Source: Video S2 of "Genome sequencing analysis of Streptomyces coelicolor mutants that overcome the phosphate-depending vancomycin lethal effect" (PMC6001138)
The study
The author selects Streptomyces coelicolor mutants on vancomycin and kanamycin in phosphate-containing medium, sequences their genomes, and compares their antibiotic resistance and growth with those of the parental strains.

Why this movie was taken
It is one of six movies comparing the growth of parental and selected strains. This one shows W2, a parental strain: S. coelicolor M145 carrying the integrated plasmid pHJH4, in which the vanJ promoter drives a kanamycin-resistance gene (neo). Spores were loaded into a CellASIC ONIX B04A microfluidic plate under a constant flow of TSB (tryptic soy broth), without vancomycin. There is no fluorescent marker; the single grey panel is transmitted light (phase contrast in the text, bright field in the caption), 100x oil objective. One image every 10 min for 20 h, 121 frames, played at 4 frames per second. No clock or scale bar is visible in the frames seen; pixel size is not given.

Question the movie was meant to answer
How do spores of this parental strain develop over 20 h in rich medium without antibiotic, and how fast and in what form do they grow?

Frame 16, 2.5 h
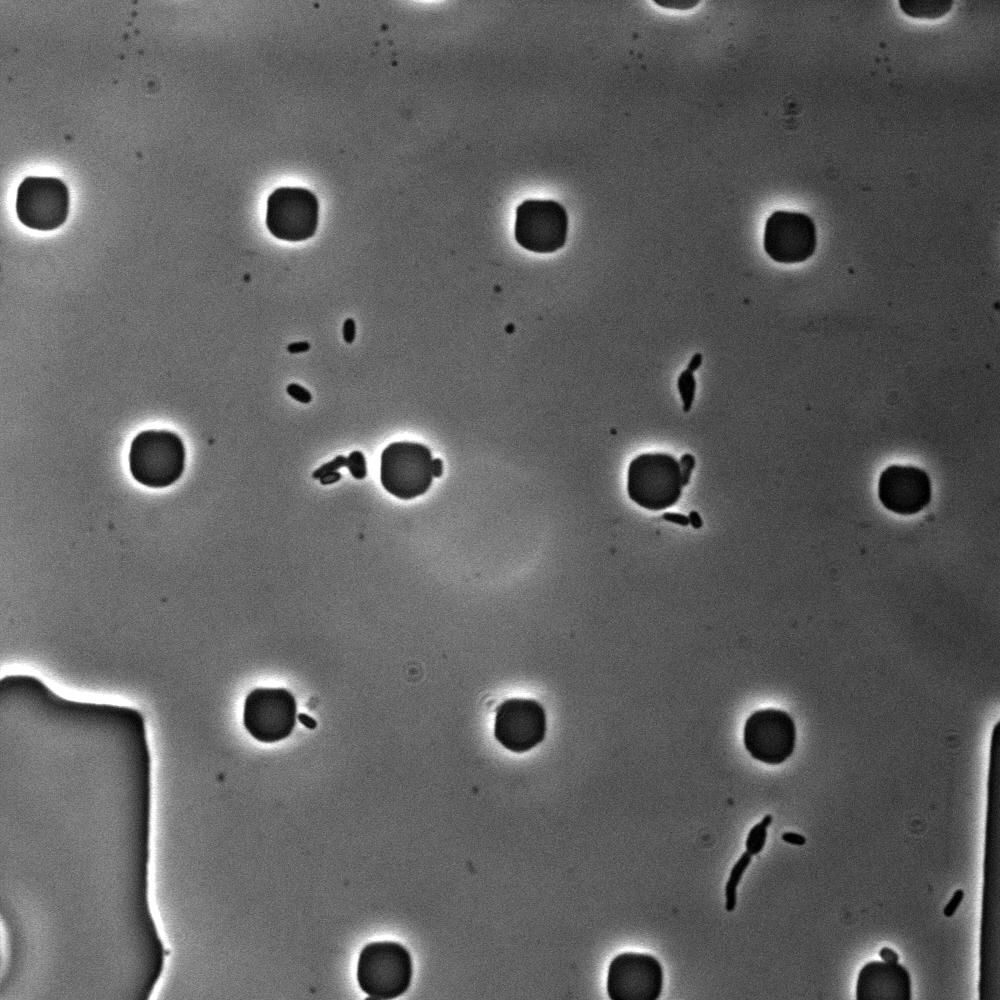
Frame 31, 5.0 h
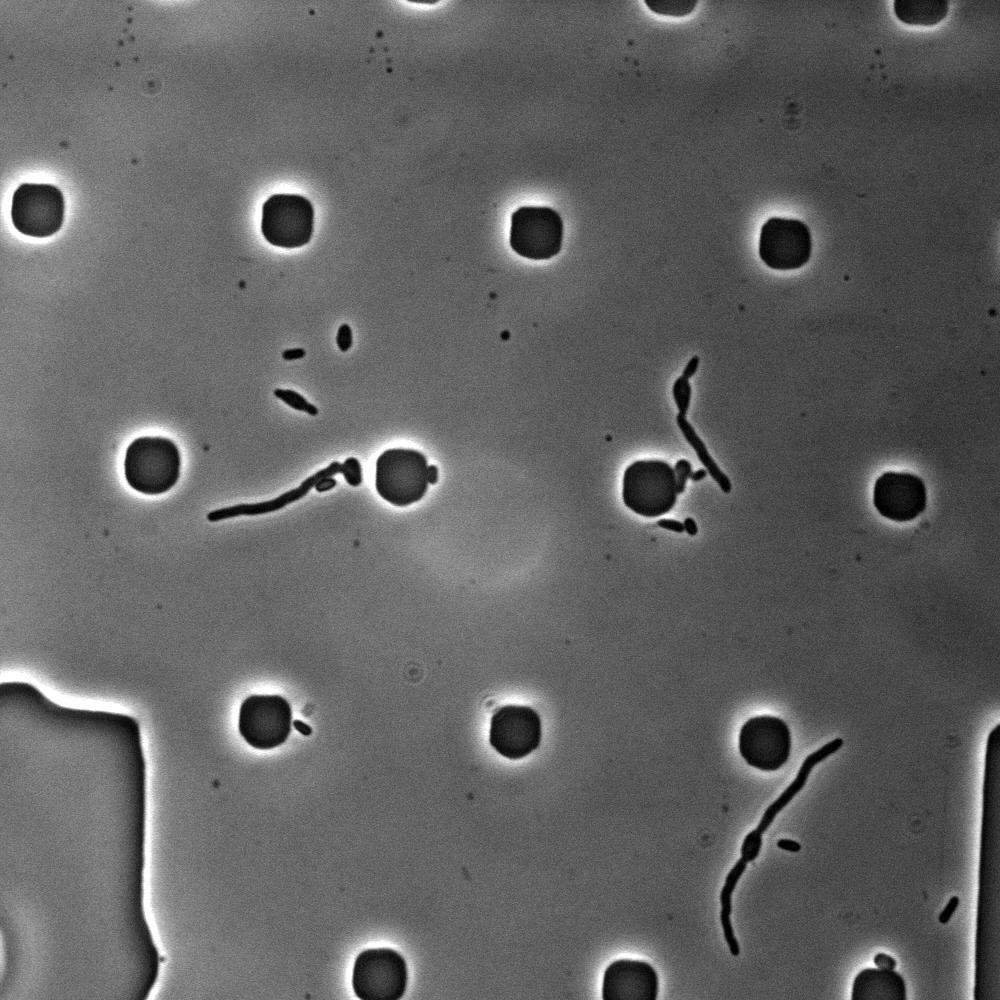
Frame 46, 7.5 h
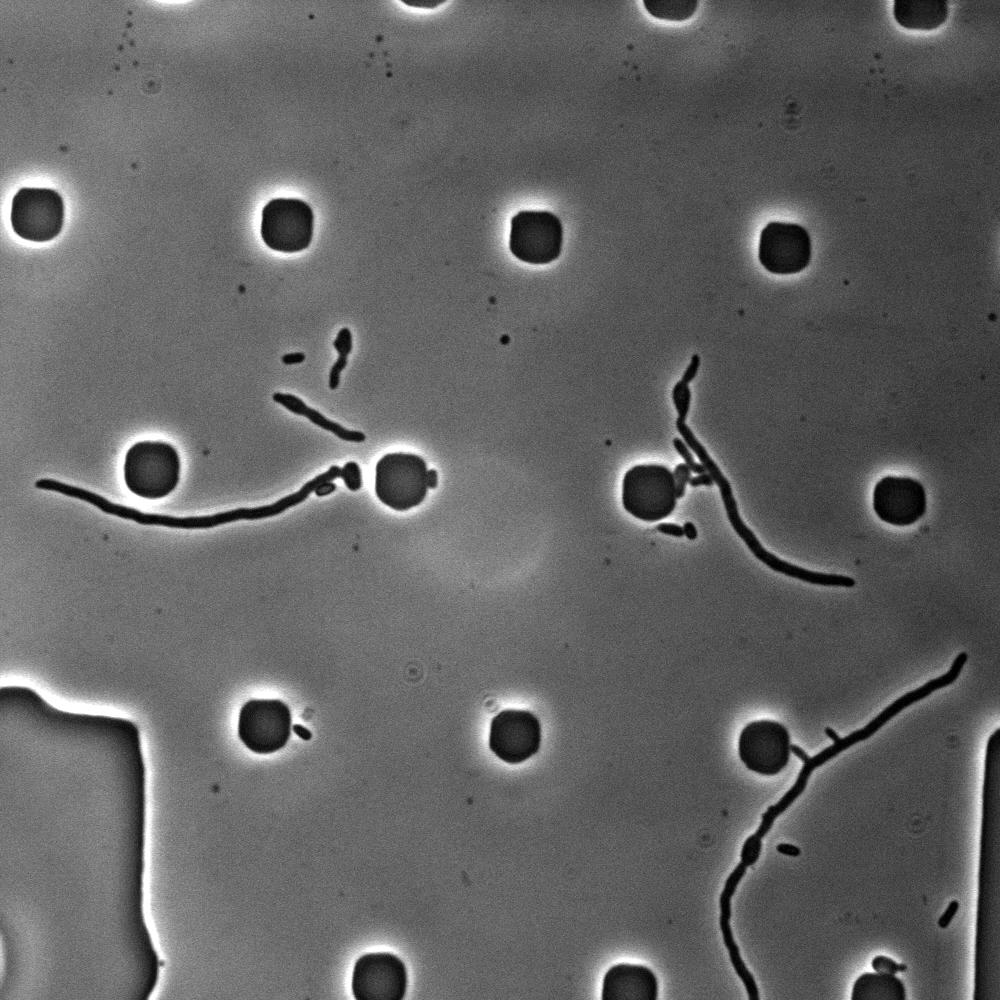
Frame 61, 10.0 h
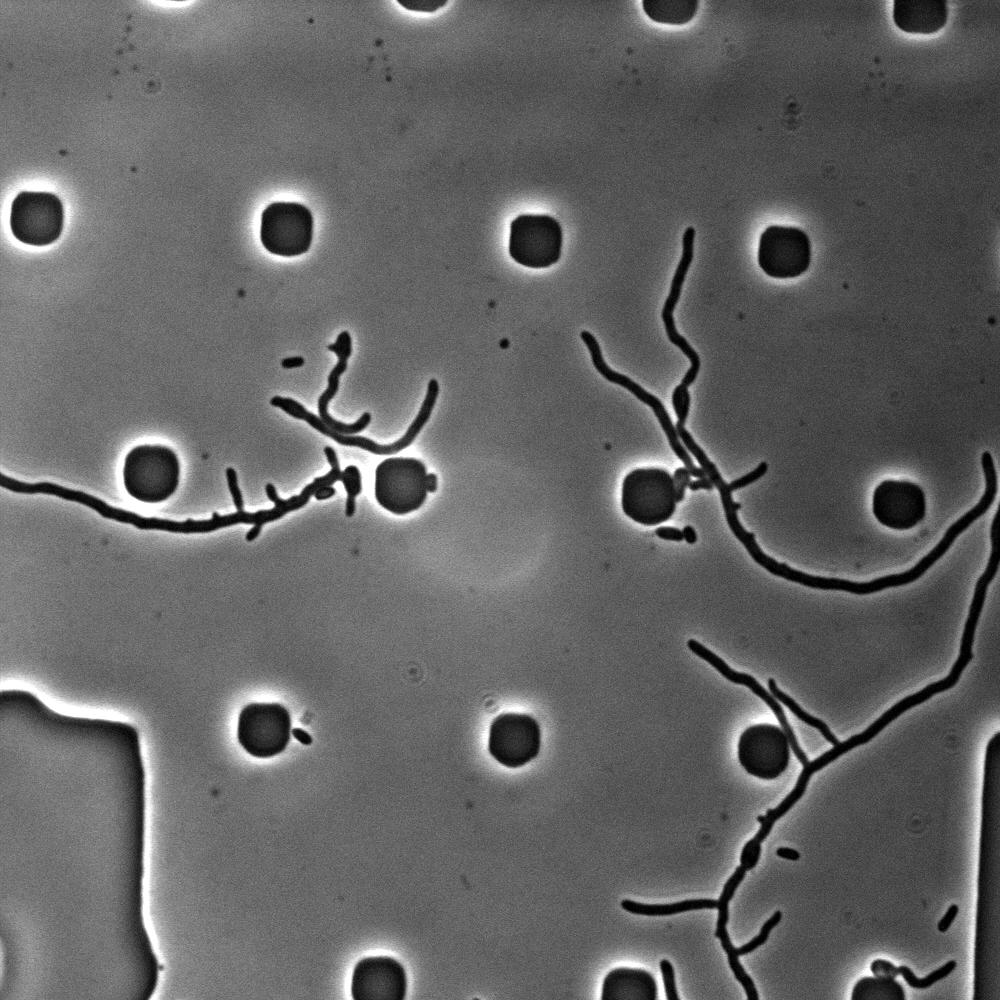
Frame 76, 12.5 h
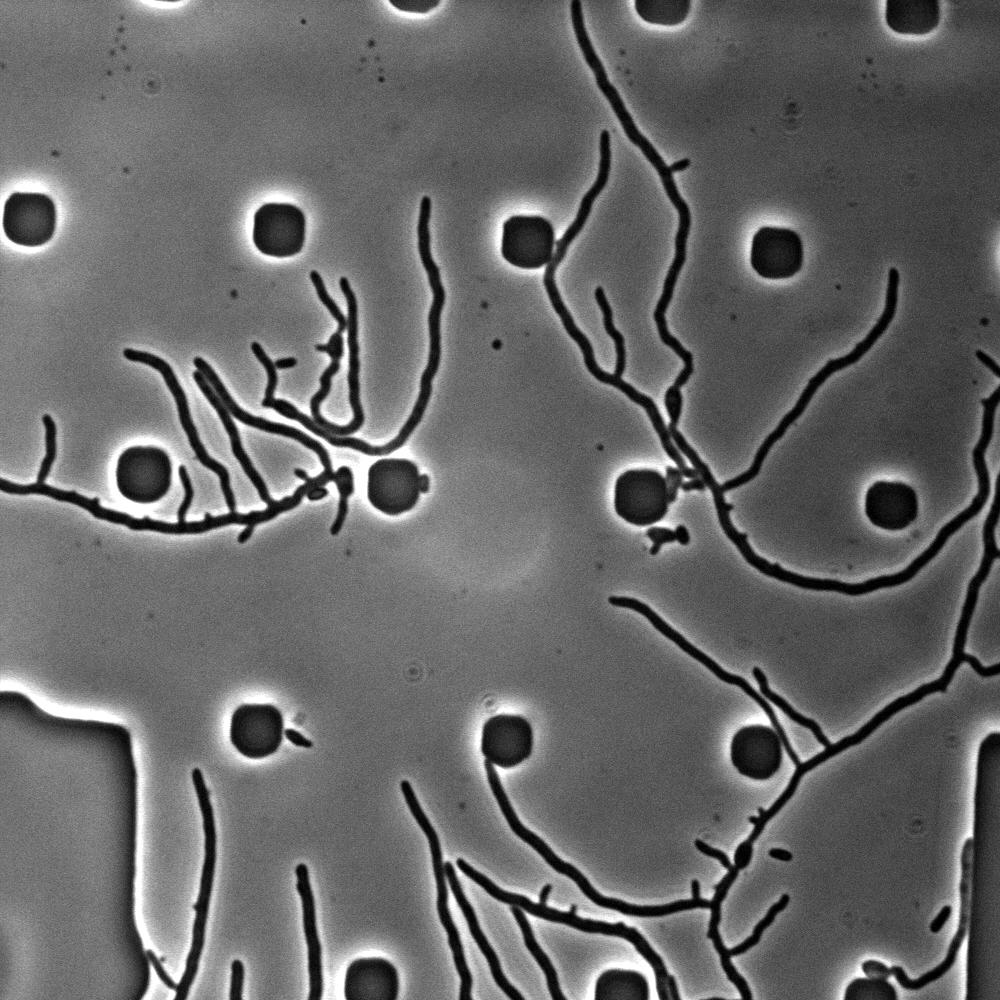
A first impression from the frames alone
Tips that start with different headings turn toward the same end of the chamber. Frames: the left germling's tube and the upper-right germling's long tube both set out obliquely away from the top of the chamber. Between about 5 and 10 h each bends through a smooth arc until it heads toward the top. The upper-right tube does much of this in open medium. One trio tube makes a near-complete U-turn after meeting its neighbour, and the other turns the same way round a pillar. Hyphae entering from below from about 10.5 h also share this heading, whereas many side branches after about 16 h do not. Inference: the founders belong to separate lineages, so repeated turning suggests a tip-level response to flow, shear or a nutrient or metabolite gradient, which weakens once hyphae obstruct the flow. Counterexample: the oldest germling's lower tube leaves view in the opposite direction. Pillars and contacts explain part of the turning.

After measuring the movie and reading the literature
Bacterial filament tips curve toward one chamber side
In two movies of parental Streptomyces strains growing in a flow chamber, 5 of the 7 early filaments that set out sideways or away from the top later curved round toward it, two of them clearly in open medium, and most later tips pointed that way; the cause was not tested.

What causes the turning was not tested: no flow map, no reversed flow, and too few founders for a founder-level test. What is seen is narrower. In W2, 5 early tubes set out sideways or away from the top of the image, and 4 of them later turned toward it; the oldest germling's lower tube left downward. In W1, the other parental strain, 1 of 2 clearly downward tubes swept through a near half-circle in open medium and grew back up past its origin, and the other left downward. So 5 of 7 turned, by eye. Only two did so clearly in open medium: the W1 tube and W2's upper-right tube, the latter after an early touch by a neighbour. The two trio turns were at contacts, and the left tube passed close to a pillar.

Most later growth shares the heading. In W2, new-growth headings go from nearly random at frames 12-40 (R=0.17) to ordered at frames 57-87 (R=0.81-0.84, about 90% within 60 degrees of up), then loosen without vanishing (R=0.54). W1 goes from mostly down (8 segments) to up (R=0.77 at frames 72-87). Hyphae entering from below inflate these values. With steps that had obstacles ahead removed, turning still points to 87 degrees in W2 (p=0.006) and 73 degrees in W1 (p=0.047), without consistent handedness. Paths from one founder are related, so these values are optimistic.

The selected strains give little support. L5 shows the upward term only with contact steps included; L1 turns rightward and only with contacts; L2 and L4 are not significant by sign-flip. Their chip positions and genotypes differ, so they are neither clean negatives nor repeats.

In the three tubes tested, older wall stays within about a pixel, apart from one transient comparison, while the tip moves on. The bend is therefore made at the growing apex. Current could still push the apex before it hardens. In W1 tips cross a bright step at the top and some then defocus, consistent with a taller space; flow direction is unknown.

I give about 0.55 to a cue shared across the two fields, with chemistry the likeliest kind (0.25), and the rest to contact and crowding or chance. The source paper mentions only growth rate and aberrant form; its figures opened show no growth frames. The nearest paper opened shows fungal hyphae re-aiming in microfluidic flow. New here is only the description in Streptomyces. Reversing or stopping flow with tracer beads would decide.

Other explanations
(a) Flow or shear pushing the soft apex before its wall hardens, about 0.2. For: constant perfusion at 2 psi. Against: delayed order. Not excluded, since flow direction could not be measured. (b) Confinement or ceiling height, about 0.1. For: the step in W1. Against: it lies hundreds of pixels from the first turns. (c) Contact guidance by pillars and neighbours plus avoidance of crowded mycelium, with no field-wide cue, about 0.25. For: both trio turns, the left tube's nearby pillar, the upper-right tube's first deflection, and a W1 U-turn that runs round a pillar at about 100 px. Against: the up-term survives removal of steps with obstacles ahead in W2 and W1; that filter looks only ahead, within 45 px. (d) Chance persistent curvature in a few founders, about 0.2. For: 7 tubes, 2 opposed, related paths, W1 sign-flip p=0.047 only. Against: W2 p=0.006 and a similar target in W1. (e) Intrinsic handedness: disfavoured; opposite bends, and a constant term not distinguishable from zero in W2 and W1. (f) Drift or passive sweeping: disfavoured for the three tubes tested. (a) and (b) are kinds of field-wide cue and are included in the 0.55.

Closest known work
Nearest opened: PMC11288418 (passages read). Aspergillus nidulans hyphae in a two-layer flow device change direction in response to carbon, nitrogen and pH, and polarity-marker mutants leaving the channel turn and elongate upstream. Same: hyphal tips re-aim in a microfluidic flow. Different: a fungus, and imposed chemical layers with controls. Also opened: PMC6727546, Streptomyces microfluidic growth quantification; my search terms matched only the abstract and background, nothing on tropism. Abstracts only: PMC2728830 (fungal hypha orientation), PMC4371639 (Candida contact reorientation), PMC6262040 and PMC10989842 (Streptomyces on chips). Left as new: a description of common-direction tip turning in a bacterium, Streptomyces, in two fields, without a cause. My title-and-abstract searches of open papers cannot rule out earlier reports.

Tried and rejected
Against or inconclusive: particle tracking for flow direction failed, picking up hundreds of noise spots per frame. The six-movie heading run returned nothing; its replacement covers only W1 and W2, so the L movies have no heading-by-time curve. W1 contact-free p=0.047 is marginal. L5, L1, L2 and L4 contact-free sign-flip p = 0.188, 0.89, 0.168 and 0.30; the L2 bootstrap up-term excludes zero (0.185 [0.032, 0.352]) while its sign-flip test does not, so the two tests disagree. L1 all-steps handedness term excludes zero (0.094 [0.005, 0.201]). Start headings of automated W2 paths were already upward (78%), because many are branches, so start-versus-end headings cannot show turning. Passive bending rejected for 3 tubes. Chip-geometry search found nothing useful.

